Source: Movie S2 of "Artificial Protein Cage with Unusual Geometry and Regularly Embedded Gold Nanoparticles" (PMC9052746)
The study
The authors make cages from TRAP, a ring-shaped bacterial protein of 11 identical monomers, here the K35C/R64S mutant, which carries a cysteine in each monomer. Incubating the rings with gold nanoparticles produces a large (about 22 nm) or a small (about 16 nm) cage. They characterise the small cage's structure, mechanics and stability. These are purified protein particles; no cells are present.

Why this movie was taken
It is part of the stability tests, which include agents with thiol or phosphine groups. The small cage is imaged by high-speed atomic force microscopy with 3 mM DTT, a thiol-containing reducing agent; a companion movie has no DTT. There is no fluorescent marker: the image is surface topography, with brighter colour presumably meaning greater height (no colour scale is given). Single panel, 0.5 frames per second (2 s per frame), printed clock 0 to 110 s. When DTT was added relative to 0 s is not stated. Scale bar 10 nm.

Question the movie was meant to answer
Does the cage's shape, height or integrity change over time in the presence of DTT, and if so, how?

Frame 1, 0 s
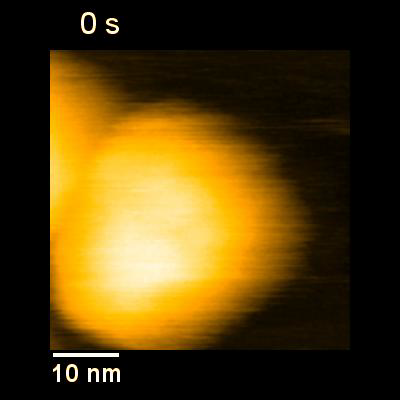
The small TRAP cage starts this recording as a single raised, rounded particle, with no gap or detached ring resolved, so it has not visibly fallen apart even though DTT is present. Its highest region lies off-centre on a broad, uneven top. That may reflect individual rings, each roughly 8 nm across, or a tilted cage, but no ring is clearly resolved. A second raised object, probably another cage, abuts it at the edge of the scan. The cage spans well over 30 nm here against a nominal 16 nm, probably in large part because the probe tip broadens its flanks, so relative height is a safer guide than width.

TRAP rings normally bind tryptophan and RNA in bacteria; here each monomer's engineered cysteine lets rings join into a hollow shell. In the larger cage, other work shows that single gold(I) ions bridge opposing cysteines as S–Au–S staples. The small cage presumably relies on similar gold–thiolate links. DTT's two thiols can compete for that gold, so exchange should free the rings, and loss of enough links should make the shell sag, open or shed rings. Because the time of DTT addition is unknown, this frame is not necessarily an untreated baseline, and some links could already be broken.

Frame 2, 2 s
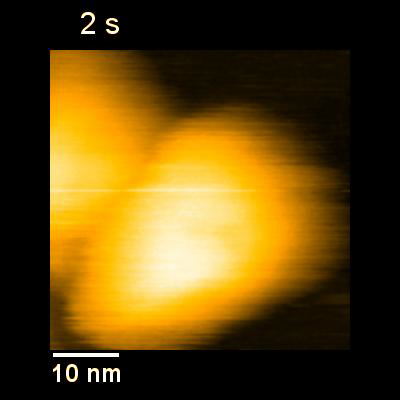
The cage stays intact over these 2 s: its off-centre summit with a slightly lower area beside it persists, and no ring or fragment comes away. The cage and its neighbour both lie about 6 nm further along in the same direction, with their contact preserved. That shared shift is most simply drift of the sample relative to the scanner, though two adhering cages sliding together cannot be excluded. The cage's outline also leans from rounded into a slanted oval, as drift during a line-by-line scan would make it, so neither change is evidence that the shell is expanding, flattening or bending.

Because the uneven top travels with the cage, it is probably a real feature of the particle, and the cage has not obviously rolled or turned. More of the neighbour is now in view, and its broad, similarly high top supports its being a second cage. If DTT is already exchanging with the presumed gold–thiolate links, too few have yet been lost to change the shell's shape clearly; one unchanged interval cannot show that those links resist DTT.

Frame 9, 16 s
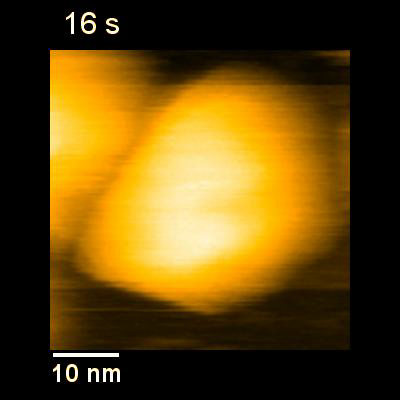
The small cage is still in one piece after another 14 s in DTT, and no ring-sized notch or loss appears in its shell. It moves about 8 nm more, in a direction roughly at right angles to its earlier shift, mostly by 6–8 s, then nearly stops. Its outline changes from a slanted oval to an upright, blunt-cornered form over those same first seconds and then holds to 16 s. Since drift during a scan distorts shape, and the cage's lower edge was partly cut off before, this is probably not the shell remodelling.

By 12–16 s a shallow dip separates two high patches roughly 10 nm apart on the cage's top. They could be neighbouring rings with a seam between them, but a similar low area was present at 2 s, so the dip is not evidence of opening. The top looks only marginally lower, within frame-to-frame variation.

Streaky signal beside the cage at 14–16 s could be mobile protein or unstable tip contact; nothing is seen leaving the cage. Any gold–thiolate exchange so far has not visibly weakened the shell.

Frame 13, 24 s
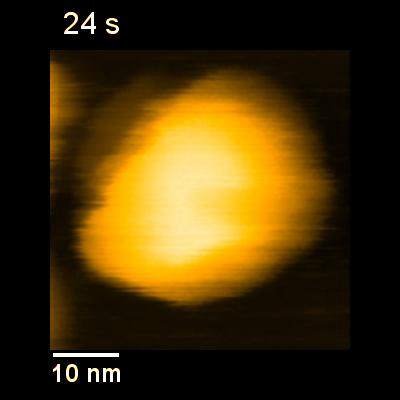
The neighbouring particle pulls away from the small cage or breaks up, while the cage itself stays whole. The neighbour's signal beside the cage turns streaky at 20 s, is cut off abruptly partway through the 22 s scan, and by 24 s has receded roughly 10 nm to a sliver. The cage barely moves, so this is not shared drift, and their contact was weak enough to be lost. Tip-driven sliding is the simplest cause; DTT-induced disassembly of the neighbour is possible, but most of it lies out of view.

A low ledge now shows on the cage's exposed side. It could be a fragment or ring left behind, or part of a flank the neighbour had hidden. The dip between the cage's two high patches is clearer and opens toward the opposite side, perhaps from sharper imaging or slight local loosening. The sudden brightening across both particles and the background at 18 s is a measurement offset, not swelling. The shell is still holding together, so any gold–thiolate loss remains unproven.

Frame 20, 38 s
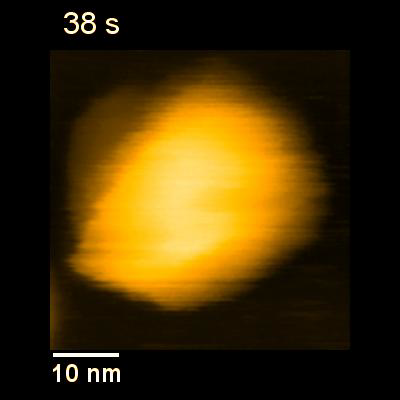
The small cage remains one particle through these 14 s, and its shell does not open progressively in DTT. The dip between its two high patches stays in the same place, looks sharpest around 32 s and is shallower again by 38 s. That weakens the earlier suggestion of local loosening and fits a stable seam or hollow between rings, resolved better in some scans than in others. The top is slightly lower than at 24 s, too small a change to call sagging.

The neighbour's upper remnant leaves view by 28 s, while the low ledge persists and gains a rounded border. It shifts with the cage, so it is probably attached protein, such as a ring or fragment left by the neighbour, or a low part of the cage's own flank; a tip-shape artefact is also possible. It does not grow as the cage shrinks, so it is not evidence of shedding.

A small point on the opposite flank fades by 38 s, and a lower corner sharpens; neither shows lasting remodelling. Any gold–thiolate loss remains below what topography reveals.

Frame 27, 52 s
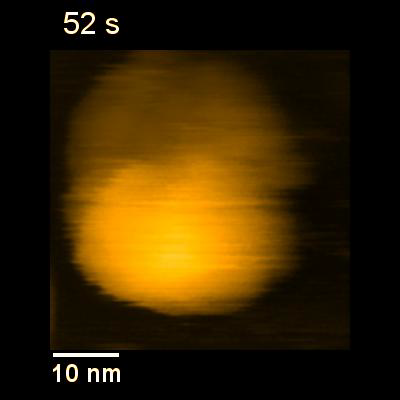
The small cage breaks open and loses much of its shell in steps, the first clear failure of this recording. Its outline roughens at 42 s and a shoulder drops away at 44–48 s. By 50 s nearly the whole upper half has collapsed to a low layer, and by 52 s the remaining half is lower and rounder. The opposite border and the background hold steady, so drift or a measurement offset is unlikely. The abrupt steps at single scan lines fit protein giving way within one scan.

The low layer is probably rings or shell fragments left on the support. It joins the earlier ledge at nearly the same height, so the ledge was probably also about one such layer thick. That match does not tell whether the ledge came from this cage or from its neighbour, since both could leave the same kind of rings.

DTT probably thinned the presumed gold–thiolate links until the shell failed cooperatively, which would explain a long quiet period followed by rapid loss. A related TRAP cage also falls apart within 120 s in DTT under high-speed AFM (PMC9585630). In this study's companion movie, taken to be the DTT-free one, a small cage remains tall at about 100 s although it is scanned twice as often. Tip force alone is therefore less likely, but it could still have triggered the break in a weakened shell.

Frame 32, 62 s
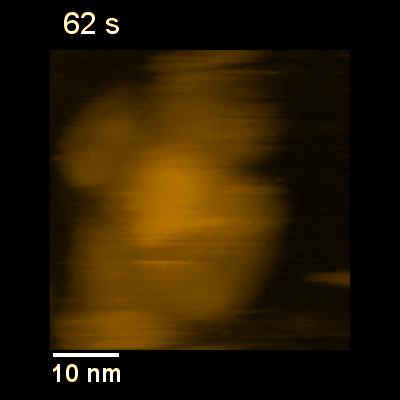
The remaining half of the small cage collapses, so by 62 s no tall shell is left, only a cluster of low pieces. The remnant is still high at 54 s, then narrows. By 58 s only its lower part stands, dropping along an abrupt edge to an intermediate patch; that last cap shrinks and roughens at 60 s, then is gone one scan later.

The low layer also divides. An oval piece, roughly 11 by 15 nm, becomes distinct at 60 s and is separated by a gap at 62 s. With tip broadening it could be a single TRAP ring lying on the support, which strengthens the reading of this layer as rings or fragments, though no central hole is resolved. The central patch that remains stands about twice as high as the layer, if the displayed height scale is linear, as one ring lying on another or a steeply tilted ring would. A low patch now covers previously bare support, and streaks nearby suggest mobile protein.

This fits rings surviving while their presumed gold–thiolate links fail. Tip force may still be driving the dispersal.

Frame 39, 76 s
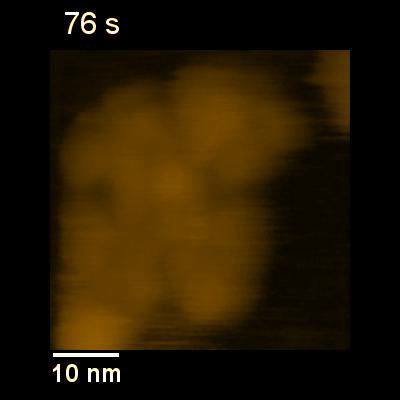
The cage remnant finishes flattening into a single layer of loosely grouped pieces. Its last raised patch, compact and about 13 nm across at 64 s, still stands about twice as high as the layer. It breaks into streaks during the 66 s scan and is gone at 68 s, leaving its site level with its surroundings. That fits a stacked or tilted ring that came loose under the tip and then settled flat or was carried off; the frames cannot tell which.

From 68 s the pieces keep a similar height, so the rings themselves are probably not unfolding. Grooves now divide the layer into rounded lobes roughly 10–15 nm wide, as expected for tip-broadened TRAP rings, though no central hole is clearly resolved. The lobes still shift: the oval's gap closes by 64 s, and the upper piece swings outward by 76 s while the lower lobes barely move. Such independent motion suggests that few rigid gold–thiolate links remain between them. A taller piece persists at the scan edge, and another object enters at the opposite corner; both are of unknown origin.

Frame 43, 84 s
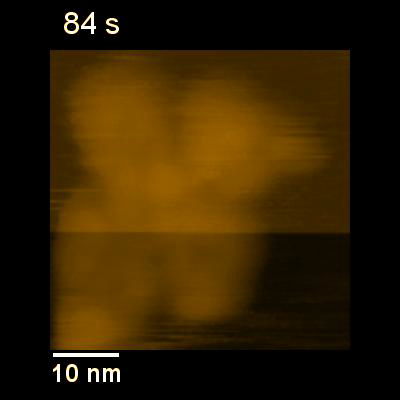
The collapsed cage's pieces rearrange but stay together, so the system now looks like loosely held rings rather than a shell still breaking up. One upper lobe pivots between two consecutive scans, at 76 and 78 s, from lying along the cluster's flank to pointing away from it, then largely keeps that pose. The lower lobes barely move. All four stay grouped around a small, slightly raised central patch, which could be overlapping ring edges or a few surviving gold–thiolate links; adhesion to the support might also hold them.

The other upper lobe develops a streaky outer tip at 82–84 s, as expected for protein that wobbles or is nudged by the probe. The separate object at the scan corner is gone at 82 s, having moved away or been dragged off. The brightening of just over half the scan at 84 s includes bare support, so it is an offset, not regained height. No shell re-forms, and tip force remains a plausible driver of these movements.

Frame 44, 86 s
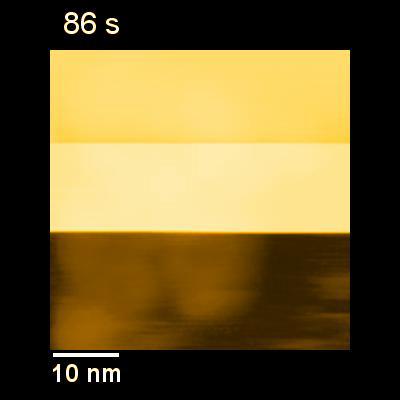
The collapsed cage shows no resolvable new breakdown over these 2 s. Both lower lobes keep their outlines and the groove between them, and the taller piece at the scan edge stays in place, so this part of the cluster remains held together or stuck to the support.

The upper two-thirds of the scan brightens in flat, full-width steps that include bare support, so this is a measurement offset, not regained height or a re-formed shell. Faint relief within it still matches the central patch and parts of the upper lobes, which suggests they remain, but the wobbling outer tip cannot be judged.

A streaky low patch now appears on previously bare support beyond the lower lobes, at the scan edge, with thinner streaks nearby. It is probably mobile protein, perhaps a loose ring or the object that left by 82 s, moving between scan lines or pushed by the tip. Since nothing is seen leaving the cluster, it is not evidence of further gold–thiolate loss.

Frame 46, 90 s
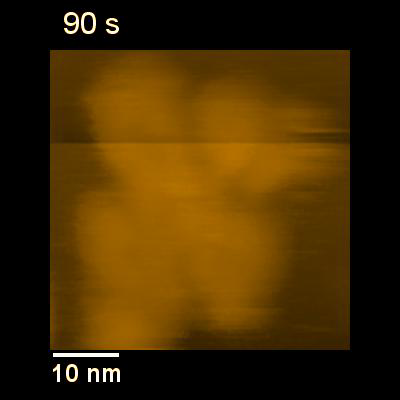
The collapsed cage keeps its pieces together, and its two upper lobes are clearly visible again at 90 s, so the scans dominated by height offsets hid no loss of a main piece. The lower lobes, upper lobes and taller edge piece are all still there. The lower lobes and edge piece lie roughly 3–4 nm further along in the same direction, most simply drift. That drift could also have carried the loose patch on the support out of view, so its disappearance need not mean it diffused away.

The upper lobe with the wobbling tip remains the most mobile part: its outer side now extends as streaks to the scan edge, with an abrupt break within them. A poorly anchored ring rocking under the probe would do this, as would a loose fragment beside it. The groove between the lower lobes is fainter, perhaps because they settled closer, but contrast is also lower. The shell does not re-form, and the pieces show no sign of flattening further. Surviving gold–thiolate links or surface adhesion could be holding them.

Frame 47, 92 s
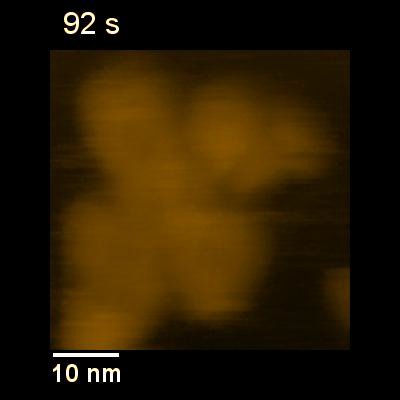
The collapsed cage stays grouped, and its most mobile region settles enough to show two parts. The streaks beside the wobbling upper lobe at 90 s become a smaller, compact lobe at 92 s, roughly 8–10 nm across and joined to the larger one by a shallow dip. This favours a separate loose ring or fragment over one rocking ring, though a broken or tilted ring could look similar.

The lower lobes and edge piece shift about 2–3 nm together while the upper lobes move less, which drift during the scan, perhaps with slight rearrangement, would explain. The groove between the lower lobes is clear again, so its fading at 90 s was probably lost contrast rather than closer packing. The overall darkening includes bare support and is an offset, not flattening.

A new object appears at the scan edge beyond the lower lobes, starting abruptly at one scan line. It probably moved or was pushed in mid-scan, and could be the patch seen at 86 s. Nothing visibly leaves the cluster, so further gold–thiolate loss is not shown.

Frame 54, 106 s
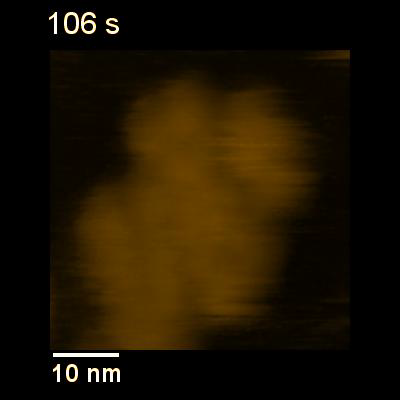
The collapsed cage keeps rearranging at its edges and loses contact with a neighbouring piece, while its core stays together. The new edge object is gone by 94 s, and the cluster changes little until 96 s. The long upper lobe then becomes angular at 98–100 s, streaky at 102 s and shorter and rounder by 104 s, as if a ring turned or tilted. The taller edge piece is cut off abruptly at 102 s and absent from 104 s, although the cluster's later shift should have brought it further into view. It was therefore probably dislodged, perhaps by the tip.

The upper lobes shift about 7 nm at 104 s and the lower lobes follow by 3–4 nm at 106 s. Drift or sliding partway through a scan explains most of this, but the upper lobes may also have moved a few nanometres relative to the lower ones. At 106 s the small side lobe is no longer distinct: it has tucked against its larger partner or left.

Ring-sized pieces still survive in DTT. One lower lobe shows a faint central hollow in several scans, as a flat ring might, but it is too shallow and incomplete to identify one. Any remaining gold–thiolate links, or adhesion to the support, permit pivoting without full dispersal. The general dimming includes bare support, so it does not show flattening.

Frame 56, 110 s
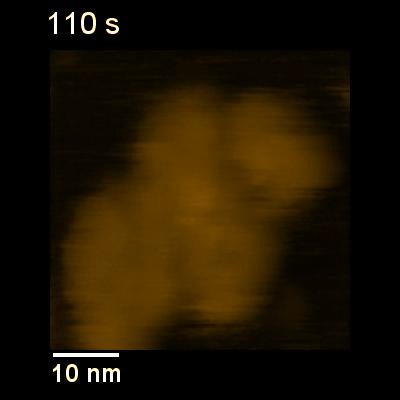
The collapsed cage ends the recording as a loose group of ring-sized pieces, still rearranging rather than rebuilding a shell. The two lower lobes come apart at their outer ends as one swings about 5 nm away by 110 s, while their inner ends stay joined at the core. The mobile upper lobe also pivots outward by about 3 nm, leaving a streaky notch beside the core. The upper lobes shift one way and the lower lobes the other, so drift during the scan could explain part of this. It would not readily open the groove between two lobes scanned on the same lines.

Pieces that hinge without leaving fit a few surviving gold–thiolate links, overlapping ring edges or adhesion to the support. Similar heights across the lobes still suggest intact rings.

Overall, the cage held for about 40 s, collapsed within roughly 25 s, then only rearranged. That fits DTT stripping the presumed links between rings, but this movie alone cannot exclude tip force.

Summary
TRAP rings are joined through engineered cysteines and gold into a hollow shell. DTT's thiols can compete for that gold, so they should free the rings; related TRAP cages are known to fall apart in DTT this way (PMC9585630). The small cage stays a tall, single particle from 0 to about 40 s, although a neighbouring particle pulls away or breaks up at 20–24 s. Its outline then roughens at 42 s and a shoulder drops at 44–48 s. Nearly half the shell collapses by 50 s, and the last tall part is gone by 62 s, leaving one raised patch about twice as high as the low layer around it. By 68 s only that layer of ring-sized lobes remains. These lobes pivot, shift and partly separate until 110 s, but they stay largely grouped and never rebuild a shell. This sequence fits links between rings failing while the rings survive. The link chemistry is inferred, however, and the scanning tip may have triggered or helped the collapse.

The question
Yes: in DTT the cage loses its shape, height and integrity. This movie clearly shows how that happens in one particle. Frames from 0 to 38 s show an intact shell whose displayed height falls by less than a tenth, 42–62 s show stepwise collapse, and 68–110 s show a low, rearranging cluster about a third as high on the displayed scale. Steady bare support during the main collapse argues against a height offset; later brightening, as at 84–90 s, is an offset.

The comparison supports DTT as the cause. In the companion movie, taken to be the DTT-free one, a small cage is tall at 0 s and still tall and compact at 102 s, although it is scanned twice as often and drifts partly out of view for a while. That makes damage by the tip alone less likely. It does not settle the matter: each condition is one cage, the tip forces may differ, and the time of DTT addition is unknown. A single cage also cannot give a disassembly rate.

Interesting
1. The cage resists for about 40 s, then fails within about 25 s. This could mean that links are lost silently until the shell fails cooperatively, or that one tip strike broke a shell already weakened by DTT. I am moderately confident in the pattern but not its trigger. Test: measure lag times for many cages across DTT doses and tip forces.

2. The collapsed pieces keep similar heights and widths near 10–15 nm, and the last raised patch stands about two layers high, so whole rings probably survive (moderate confidence; one lobe has a faint central hollow, but no central hole is clearly resolved). Test: image purified rings under the same conditions, and use native mass spectrometry on DTT-treated cages to look for 11-mers.

3. The lobes hinge around a slightly raised core without dispersing. Remaining gold links, a trapped gold particle or cluster, overlapping rings or surface adhesion could hold them (low confidence). Test: vary the support and salt, add a stronger gold-binding ligand, and look for gold in the collapsed clusters by electron microscopy.

